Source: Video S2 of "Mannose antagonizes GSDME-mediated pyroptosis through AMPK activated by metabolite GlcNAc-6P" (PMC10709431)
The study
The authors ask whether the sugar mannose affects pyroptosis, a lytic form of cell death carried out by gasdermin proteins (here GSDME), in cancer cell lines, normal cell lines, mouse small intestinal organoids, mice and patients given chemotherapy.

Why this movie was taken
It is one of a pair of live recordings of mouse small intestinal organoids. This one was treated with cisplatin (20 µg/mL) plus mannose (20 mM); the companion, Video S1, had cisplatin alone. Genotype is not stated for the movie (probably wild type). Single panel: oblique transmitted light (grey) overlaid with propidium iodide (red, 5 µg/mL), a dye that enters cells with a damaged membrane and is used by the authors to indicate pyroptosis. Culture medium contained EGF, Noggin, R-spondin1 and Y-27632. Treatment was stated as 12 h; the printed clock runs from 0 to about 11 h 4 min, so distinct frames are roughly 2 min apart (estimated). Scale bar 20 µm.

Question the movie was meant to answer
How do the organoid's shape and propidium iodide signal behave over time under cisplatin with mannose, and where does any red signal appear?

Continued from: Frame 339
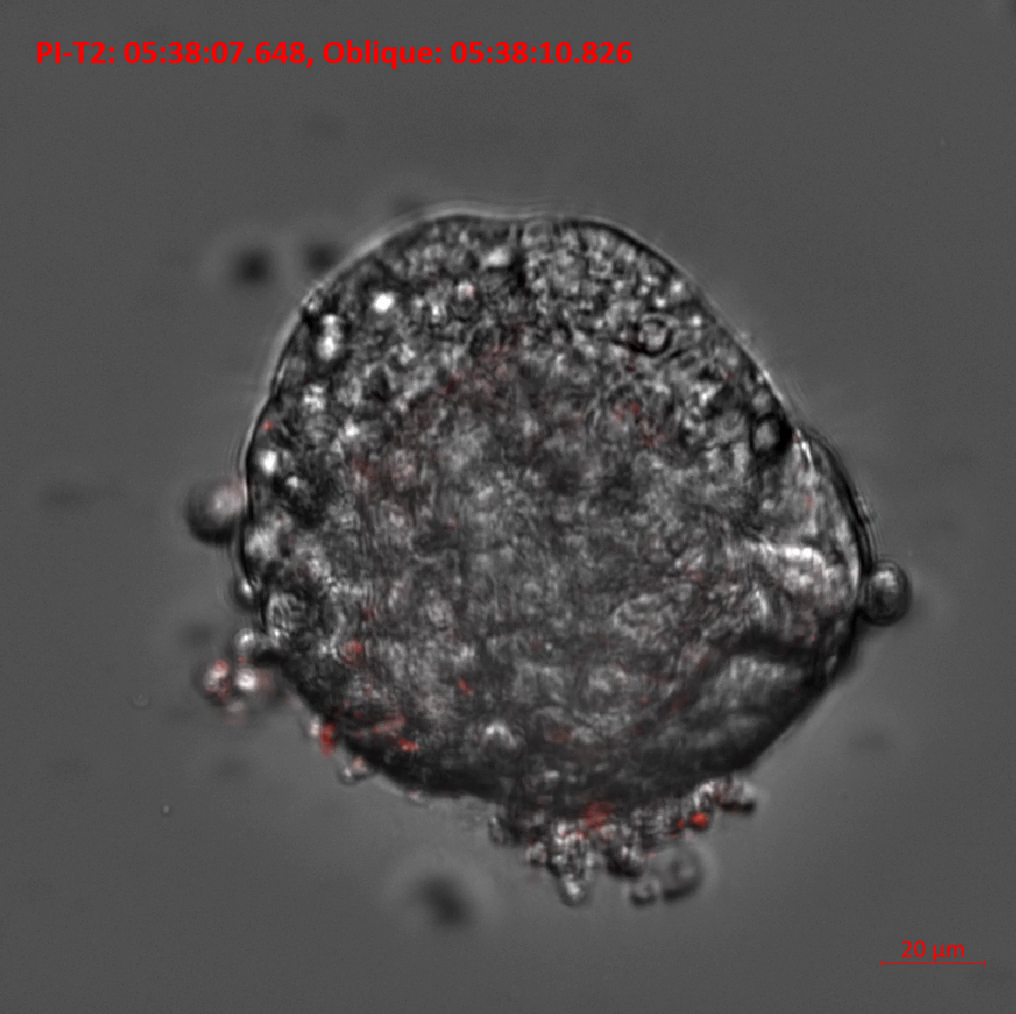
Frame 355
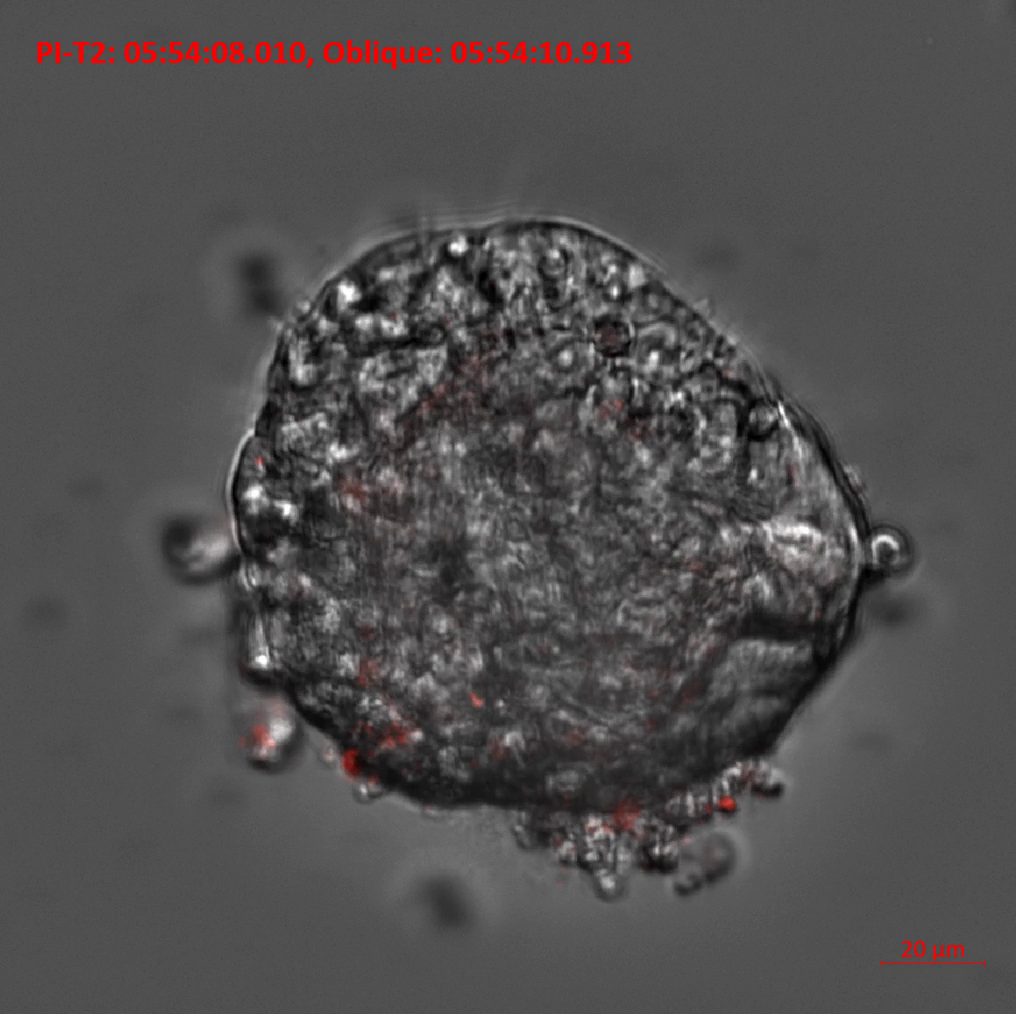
The wall is breaking up into rounded parts faster than its membranes are failing. The organoid turns by several degrees as a unit, carrying debris and stained foci with it, so I compared sites by their neighbours. On the flank opposite the lobe, a segment about 20 µm long gradually bulges from about 5:48 and is set off by a small step in the margin by 5:52. Swelling or weakened cohesion could cause this, although rotation may expose a different contour. Between the cleft and the lobe, more round outlines fill the wall, probably vacuoles or apoptotic bodies. By 5:54 one dark-rimmed body there holds faint propidium iodide, too weak and recent to call a rupture.

The shed spheres draw into a tighter, still stained clump, and the marginal focus next to it brightens, so dye entry intensifies where damage already existed. The lobe's sphere has not enlarged further, which weakens the growing-bleb reading. Overall size is unchanged, and most cells still exclude the dye.

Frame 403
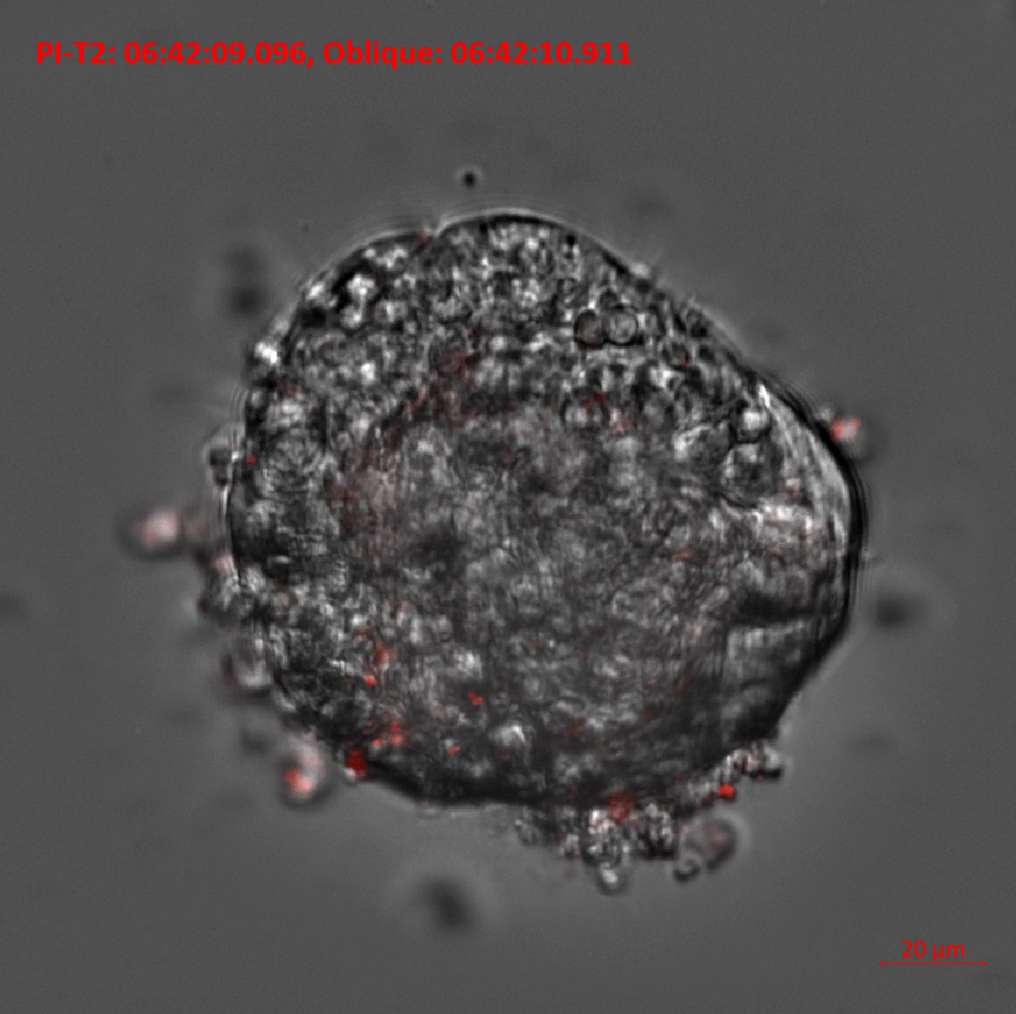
Membrane failure now reaches bodies at or outside the epithelium's surface, while most of the cell layer excludes propidium iodide. A sphere about 10 µm across beside the flank opposite the lobe is pale at 5:54, faintly stained by 6:02 and clearly stained by 6:10; its weaker signal later may partly be defocus. The lobe's sphere slides along the margin by roughly 17 µm while the tissue beneath stays in place, which suggests a detaching cell or large fragment rather than a fixed bleb. It excludes dye through 6:32, then within two minutes a compact patch of it stains and the rest stays pale. The dye may mark nucleic acid concentrated in one part of a dead body. Delayed staining fits secondary rupture of shed apoptotic material, but GSDME pores cannot be excluded.

The epithelium keeps supplying such bodies: from about 6:10, dye-negative spheres protrude between the cleft and the flank opposite the lobe, and stained ones line its lower margin by 6:26. The bulging segment there has smoothed, so it was not progressive swelling. Within the wall, the faintly stained body now has a round neighbour but has not brightened, while only small foci are added near the damaged margin. Organoid size is unchanged.

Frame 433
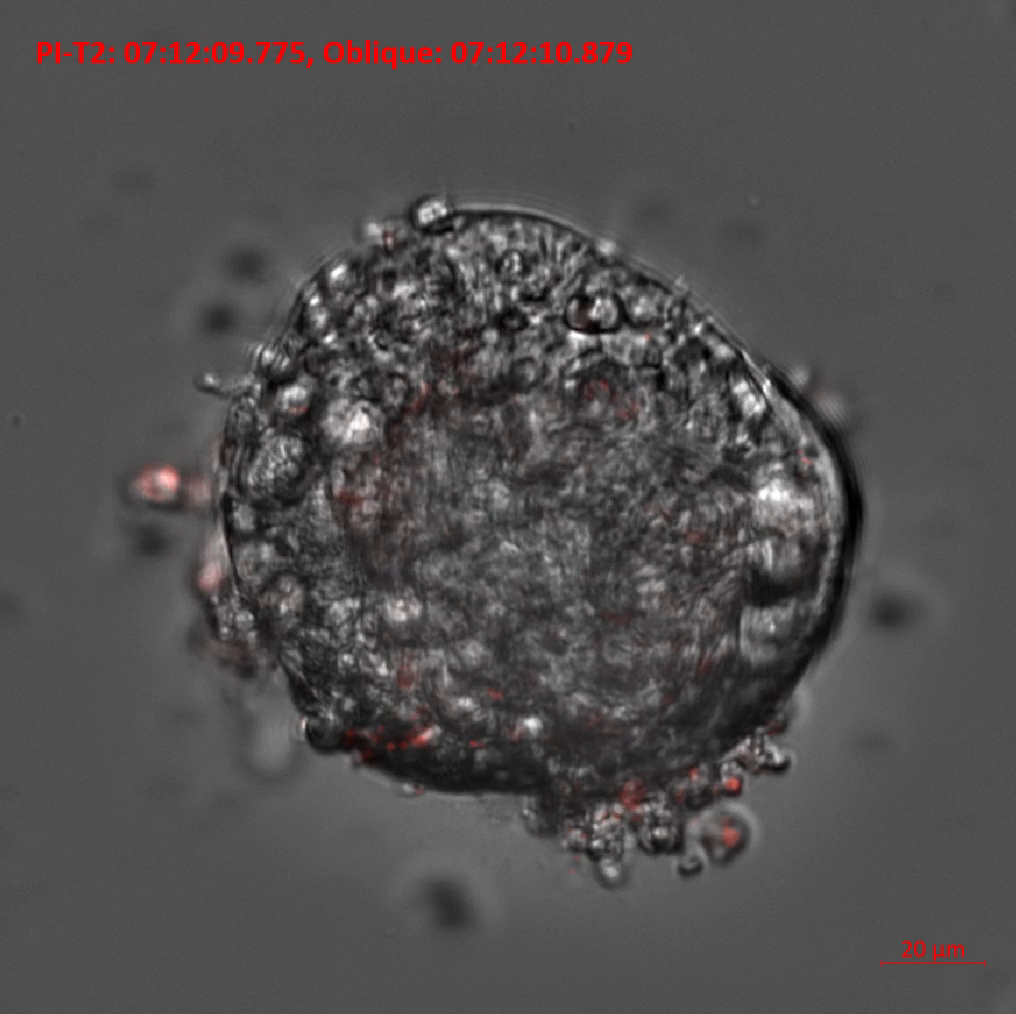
Cells in the wall are rounding up and the epithelium is expelling still-sealed bodies, which looks more like apoptotic dismantling than lysis. By about 6:46 a propidium iodide-negative sphere stands outside the margin between the cleft and the flank opposite the lobe. It trails a thin neck at 6:52 and has left its place by 6:56, leaving a short stalk, so it probably pinched off. At the damaged margin another sealed sphere bulges out from about 6:48 and stays attached. Where the old cleft meets the surface, a small, faintly stained body now sits in a step of the outline. A larger granular body beside it at 7:12 was absent two minutes earlier, so it may have drifted into focus rather than been extruded there.

Inside the nearby wall, a granular body about 10 µm across appears by 7:02 beside another rounded one. Both lack clear staining. Apoptotic rounding is likely, though mitotic rounding or refocusing is possible.

Dye entry still favours existing damage: short streaks lengthen along the damaged margin, and a sphere beside the debris gains a bright spot. The shed clump next to that margin blurs and loses signal, perhaps by leaving focus. The faintly stained wall body has not brightened, and organoid size holds.

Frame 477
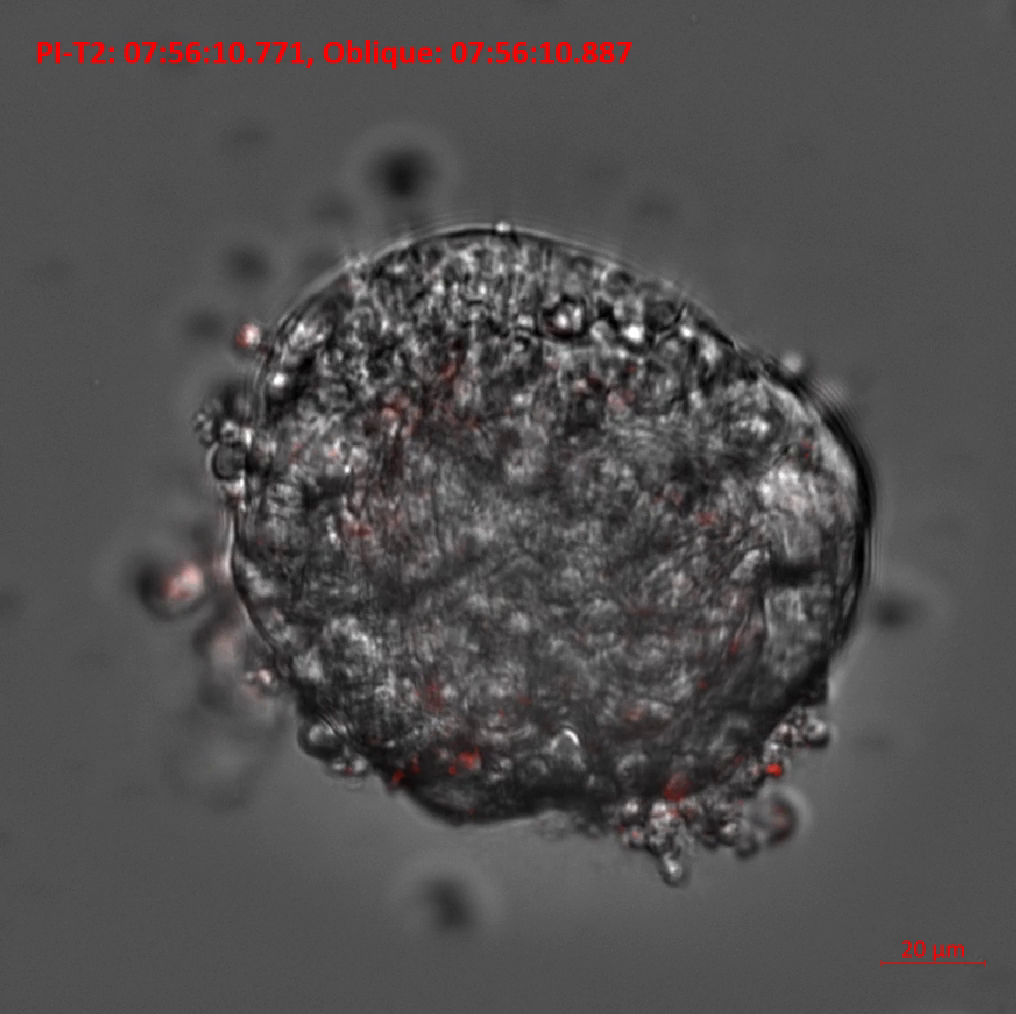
The wall opposite the lobe is releasing material piece by piece, and this material is still sealed when it emerges. A rounded body reaches the margin by 7:20, bulges through by 7:34 and remains dye-negative at 7:56. Beside it, the protruding fragments become a cluster of small spheres. This fits basal extrusion with apoptotic blebbing, although ROCK inhibition should dampen blebbing. The two rounded bodies in the nearby wall lose their outlines by 7:56. No division is seen, but rotation of the organoid and focus prevent a firm fate. The granular body beside the old cleft had gone by 7:14, a two-minute stay that fits a drifting fragment better than a cell extruding there.

At the damaged margin, the attached sphere is joined by a second from about 7:30; this dye-negative pair swells until about 7:48, then looks smaller, so protrusion there may be partly reversible.

Propidium iodide gains one clear new site, a body about 5 µm wide outside the upper part of this wall, faint at 7:34 and brighter by 7:56. The damaged-margin streaks now appear as compact spots, and small foci persist along the wall's inner edge. Neither spreads through the layer, and organoid size holds.

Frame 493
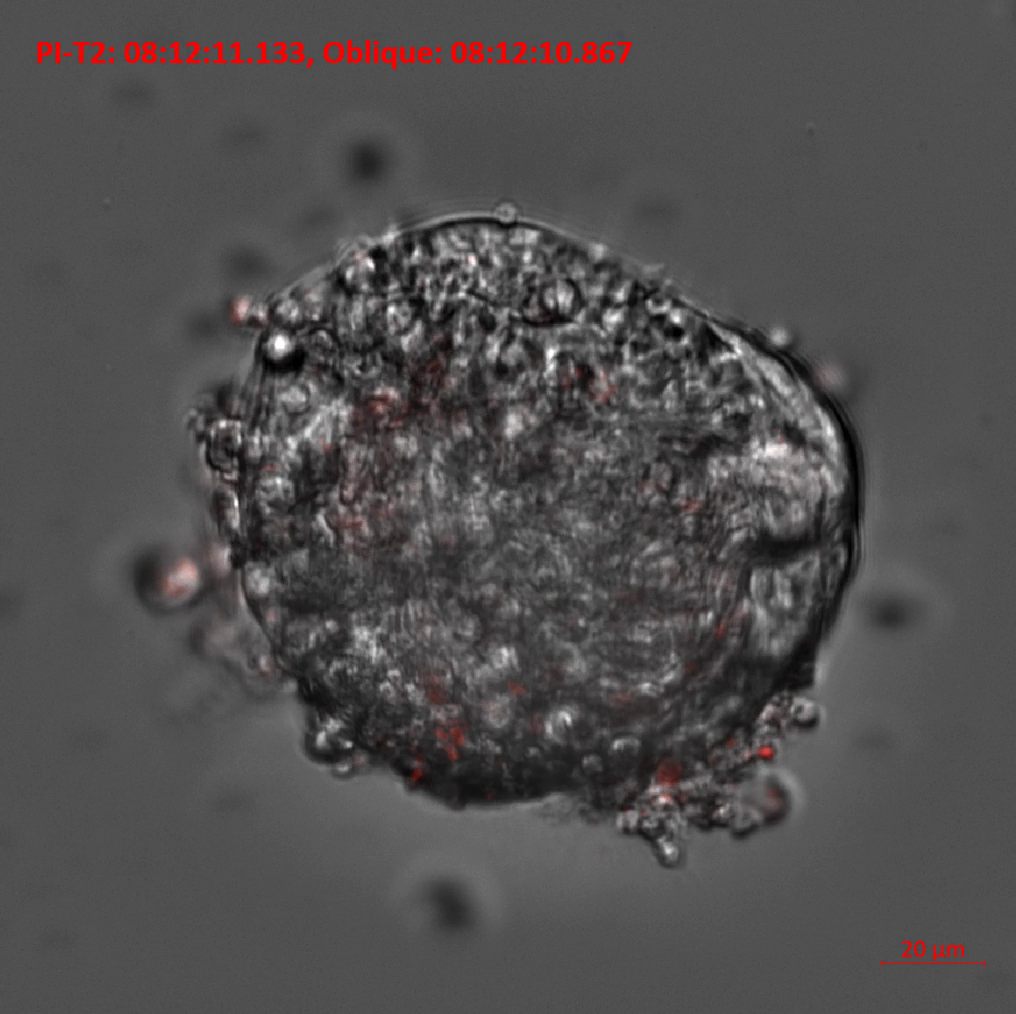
Cells in the wall keep rounding and separating into bodies with sealed membranes, and this dismantling still runs ahead of dye entry. Near the upper part of the shedding wall, just inside the margin, a small bright body becomes a smooth sphere about 8 µm across, most clearly from 8:04, without taking up propidium iodide. A rounding apoptotic cell or a large bleb is likely, though focus may exaggerate its growth. More ring-like outlines fill the adjoining wall, and a small dye-negative sphere now stands clear of its outer edge.

The faintly stained, dark-rimmed wall body seems to have lost its signal by 8:12, if the ring now in that place is the same body. That weakens the idea that it was beginning to rupture.

Propidium iodide stays at known foci: patches along the wall's inner edge look slightly broader, while a sphere in the debris brightens around 8:04 to 8:08 and then dims, so it gives no evidence of spreading lysis. The organoid shifts by a few micrometres but does not collapse.

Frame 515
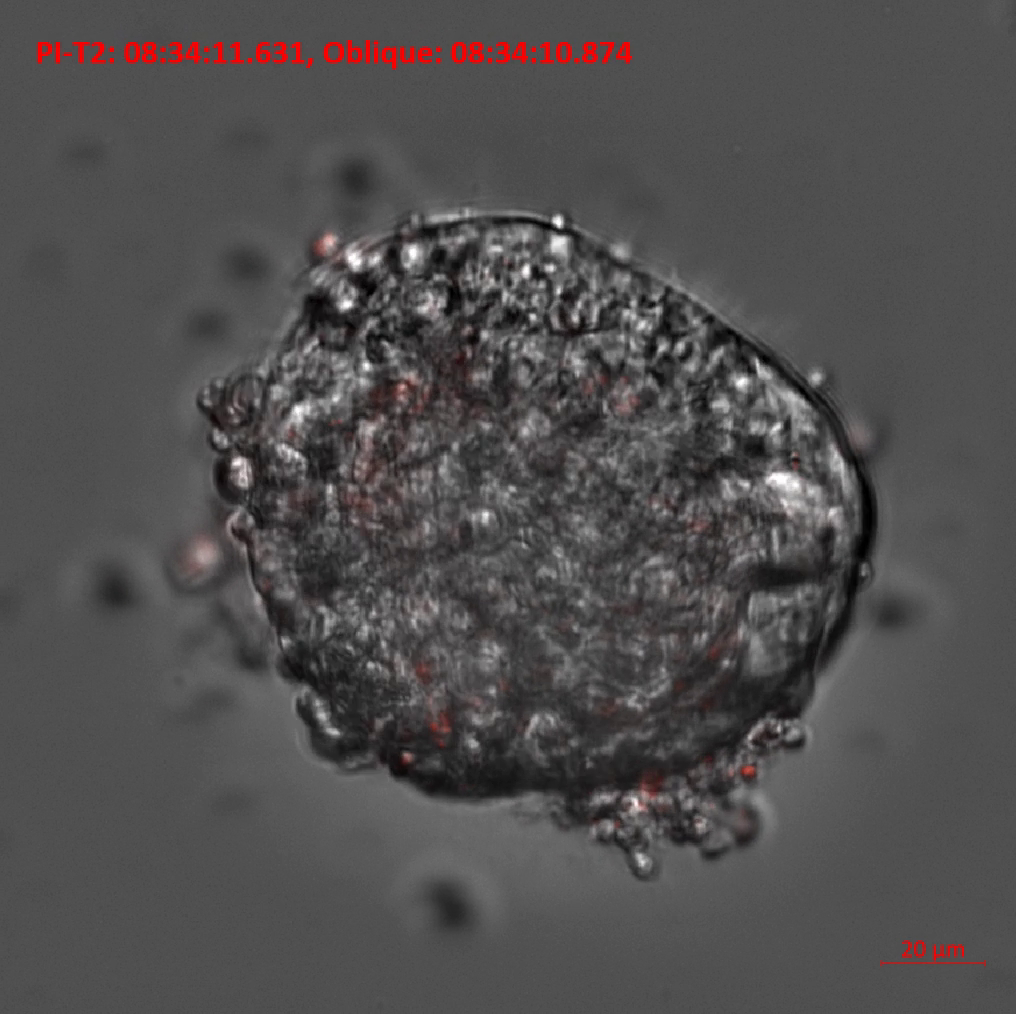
The wall opposite the lobe is still extruding sealed bodies, so dismantling continues without a wave of lysis. A flattened body on its outer margin rounds up between about 8:16 and 8:24 into a bright sphere roughly 7 µm across, then holds through 8:34 without clear propidium iodide. Smaller dye-negative spheres collect above it and a rounded bump sits below, probably apoptotic blebs or fragments leaving basally.

The smooth sphere inside the upper margin loses its crisp outline by 8:20 with no stained remnant in its place. This argues against rupture there and weakens my reading of a growing rounded cell; the organoid is turning several degrees, so a change of depth may explain it.

The body already shed beside this wall carries a more compact, brighter dye signal, fitting rupture after detachment, although GSDME pores remain possible. Inner-edge patches persist without spreading, and organoid size holds.

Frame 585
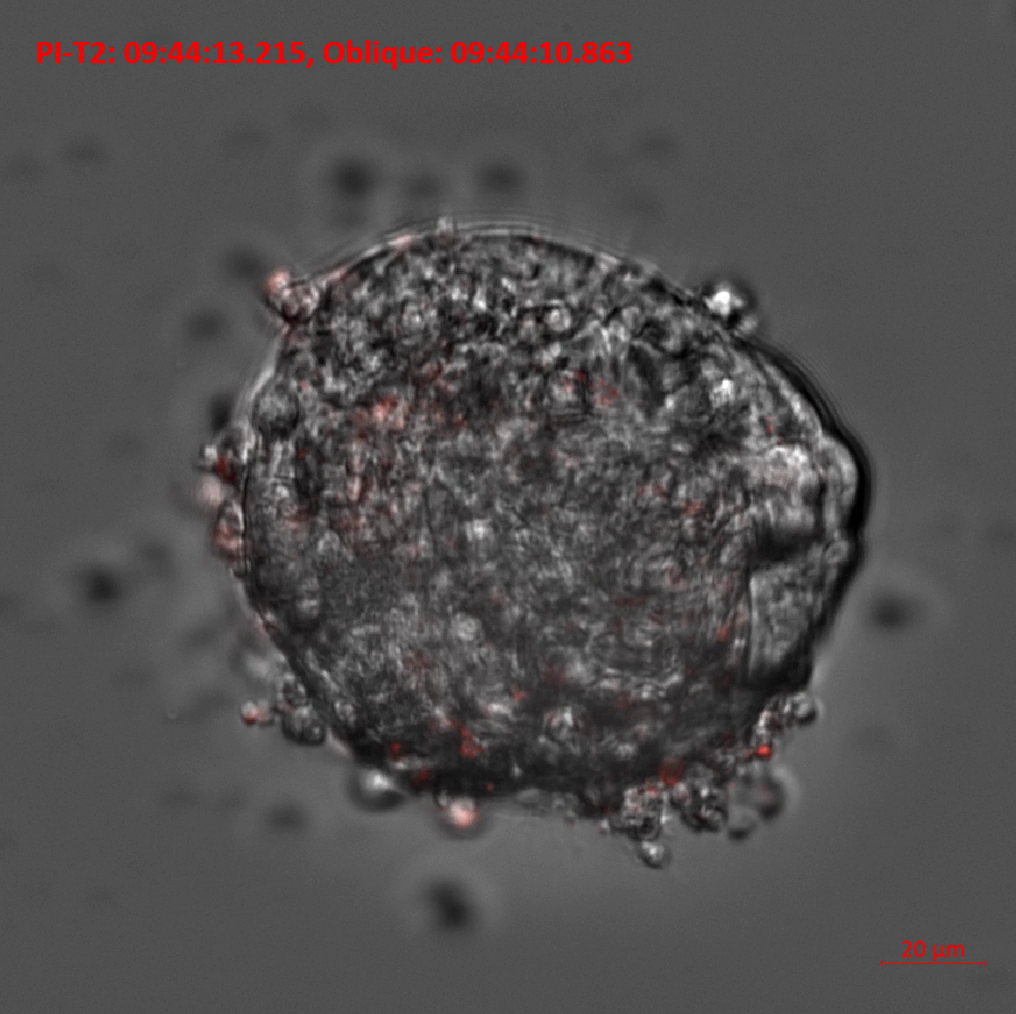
Membrane rupture is catching up with extrusion at the organoid's surface, while the epithelium itself still holds. On the shedding wall opposite the lobe, where the last interval left sealed spheres, propidium iodide appears among the attached bodies by about 9:16 to 9:20 and marks several of them at 9:44. Next to the damaged margin, a body about 6 µm across is faint at 8:58 and clearly stained from about 9:12. The delay after release still favours secondary rupture of apoptotic material, although GSDME pores could also open late.

Other bodies leave sealed. On the upper wall a small bright bump swells within about five minutes of 9:20 into a clear, dye-negative sphere some 8 µm wide, which stands off as a blurred ring at 9:34 and is gone by 9:36. Extrusion also reaches the previously smooth margin between the former cleft and the lobe: dye-negative material roughly 8 µm wide protrudes there at 9:44, from a site with only small bumps at 9:36. The lobe's edge bulges into a blunt shoulder by 9:08 without staining, perhaps from cell swelling or changed tension.

Dye inside the outline also grows modestly, with a new focus near the damaged margin from about 9:08, and may include luminal or out-of-plane material. Organoid size is nearly unchanged. Injury accumulates by shedding and scattered death, with no lytic wave.

